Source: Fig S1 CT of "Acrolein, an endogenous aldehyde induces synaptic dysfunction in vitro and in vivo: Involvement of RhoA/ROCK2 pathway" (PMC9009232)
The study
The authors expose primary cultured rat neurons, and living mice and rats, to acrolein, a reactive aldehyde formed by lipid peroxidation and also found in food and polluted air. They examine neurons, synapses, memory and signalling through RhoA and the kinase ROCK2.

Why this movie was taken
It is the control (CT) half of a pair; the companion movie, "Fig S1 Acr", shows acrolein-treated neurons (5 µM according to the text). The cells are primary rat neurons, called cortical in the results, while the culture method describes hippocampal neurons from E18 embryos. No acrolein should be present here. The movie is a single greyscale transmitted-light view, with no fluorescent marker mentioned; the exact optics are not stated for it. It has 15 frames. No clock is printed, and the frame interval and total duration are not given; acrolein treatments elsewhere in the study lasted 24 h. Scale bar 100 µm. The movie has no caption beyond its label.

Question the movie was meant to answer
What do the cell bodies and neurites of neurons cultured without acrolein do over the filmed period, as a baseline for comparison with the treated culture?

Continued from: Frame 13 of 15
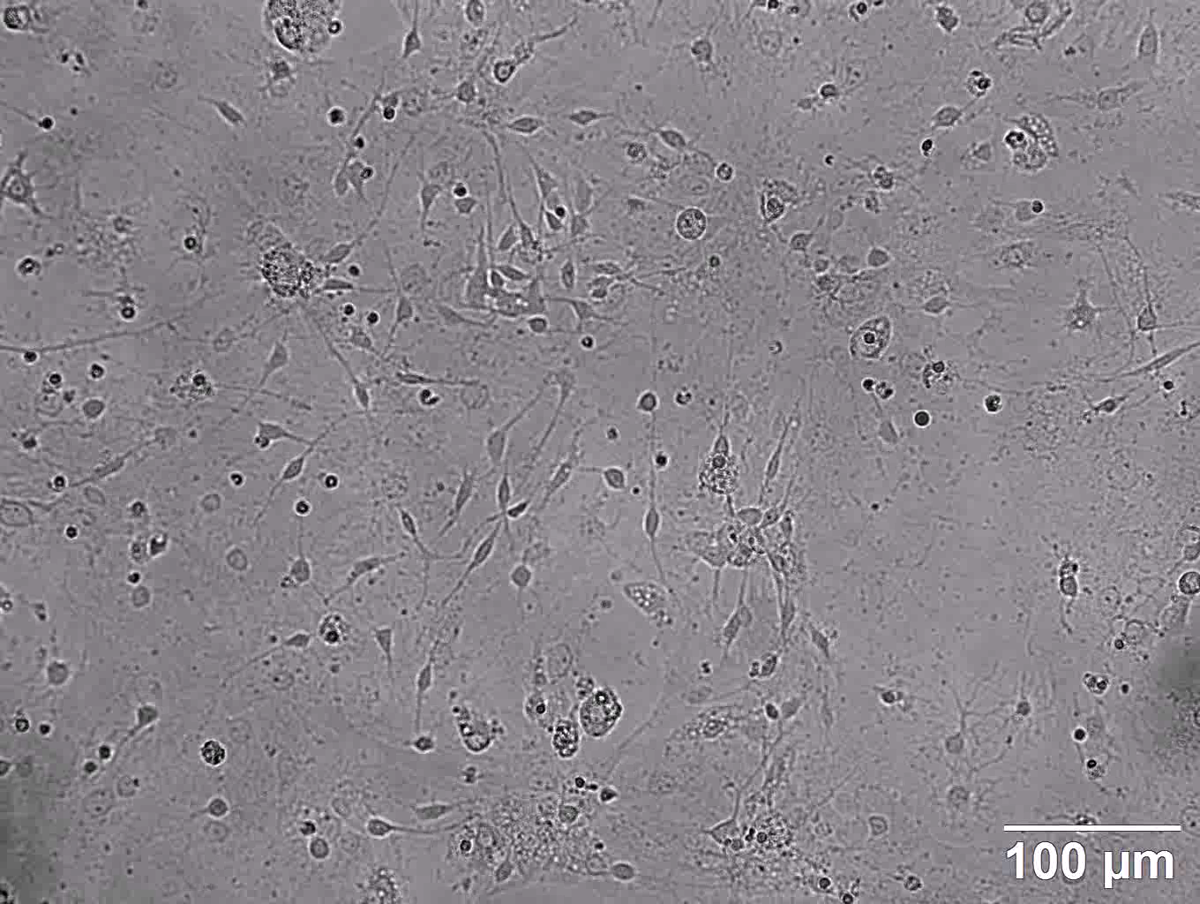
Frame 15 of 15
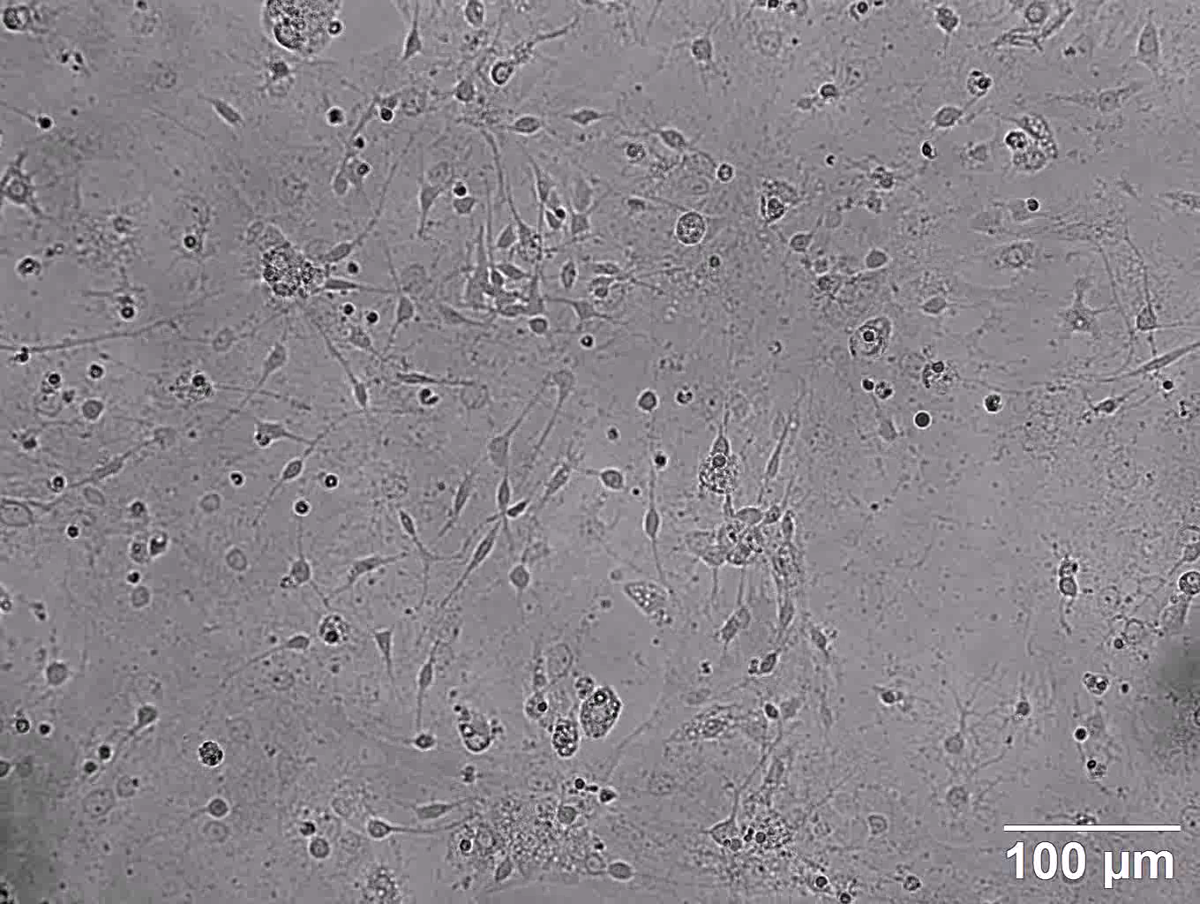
The culture ends with its central network standing, while mechanical adjustment goes on locally and no further soma condenses. Below the central group, the upper of the two somata that parted earlier rounds and drops about 2 to 3 µm toward the meeting point of several neurites, still hanging from its long process. Its former partner creeps a few micrometres farther away along its own process, so these are separate, tension-driven slides rather than a shift of the whole group.

The star-shaped cell near the right edge broadens into a pyramid at frame 14, then narrows into a star with a long upper process. The vacuolated cell right of centre becomes less regular and more elongated around its dense body. Both still remodel late, so their actin machinery remains active.

None of the condensed cells recovers, including those that shrank at frame 13. Overall, without acrolein, the clustered neurons mostly keep soma and neurites, but about a dozen scattered cells condense during the movie and a few isolated neurons lose processes. Only retraction or death well beyond this would count as an acrolein effect in the treated culture, and this movie alone cannot test acrolein or RhoA–ROCK2.

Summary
Neurons here hold their neurites through a balance of microtubule support, adhesion and actomyosin pull, amid flat, probably glial cells and debris already present at frame 1. No clock is given, so frames are the only times. The dense central groups keep most somata and thick neurites through frame 15.

Around them, single cells are lost from the start. A multipolar cell on the left condenses by frame 2, a round cell shrinks at frame 3, a second multipolar cell collapses at frame 4 and a small round cell at frame 5. Five more condense at frames 10 and 11, and three shrink at frame 13. Measured somata contract from roughly 10–12 µm to 8–10 µm and do not recover by frame 15, while their neighbours keep their size. A beaded neurite right of the central group breaks up by frame 9, and a triangular neuron at the lower left loses one process. Several intact somata below the central group slide 10–20 µm along their neurites. The vacuolated and star-shaped cells right of centre remodel to the end.

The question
The movie answers partly. Without acrolein, most neurons in the central groups keep their somata and main neurites (frames 1 to 15), with small positional adjustments. The baseline is not static: about a dozen cells condense without recovering (frames 2 to 13), and some isolated neurons lose processes (frames 4 to 9). From about frame 11 video compression erases the faintest neurites, so their late disappearance is no evidence of retraction; the branched neuron at the lower right, for example, keeps its main branches. A treated culture should therefore be compared by rate and extent of loss, not by whether loss occurs. Without a frame interval, cell-type markers, a death marker or replicate fields, I cannot give rates per hour, confirm death or identify every cell. This movie alone cannot test acrolein or RhoA–ROCK2.

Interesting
First, the losses fall mostly on isolated or peripheral cells, not on the dense central groups. Contacts or local trophic support may protect neurons; low-density neurons are known to be harder to keep alive in culture (PMC4102532). Moderately unsure: one field, and condensation is easier to see in isolated cells. Tracking labelled neurons at several plating densities, with a death dye, would test this.

Second, the losses are uneven in time: four by frame 5, none from frame 6 to 9, five at frames 10 and 11, then three at frame 13. Chance, an irregular frame interval or a shared stress such as medium change, evaporation or light could all do this. Fairly sure of the timing in frames, unsure of cause. Replicate fields with a death dye, time stamps and an unilluminated control would separate these.

Third, the vacuolated cell right of centre changes from a ragged, angular outline to a smooth, elongated one around a persistent dense body (mainly between frames 7 and 9), and keeps adjusting. It may be a microglial cell holding engulfed debris. Moderately confident it is alive, less so about its type. IBA1 staining and pH-sensitive labelled debris would test phagocytosis.

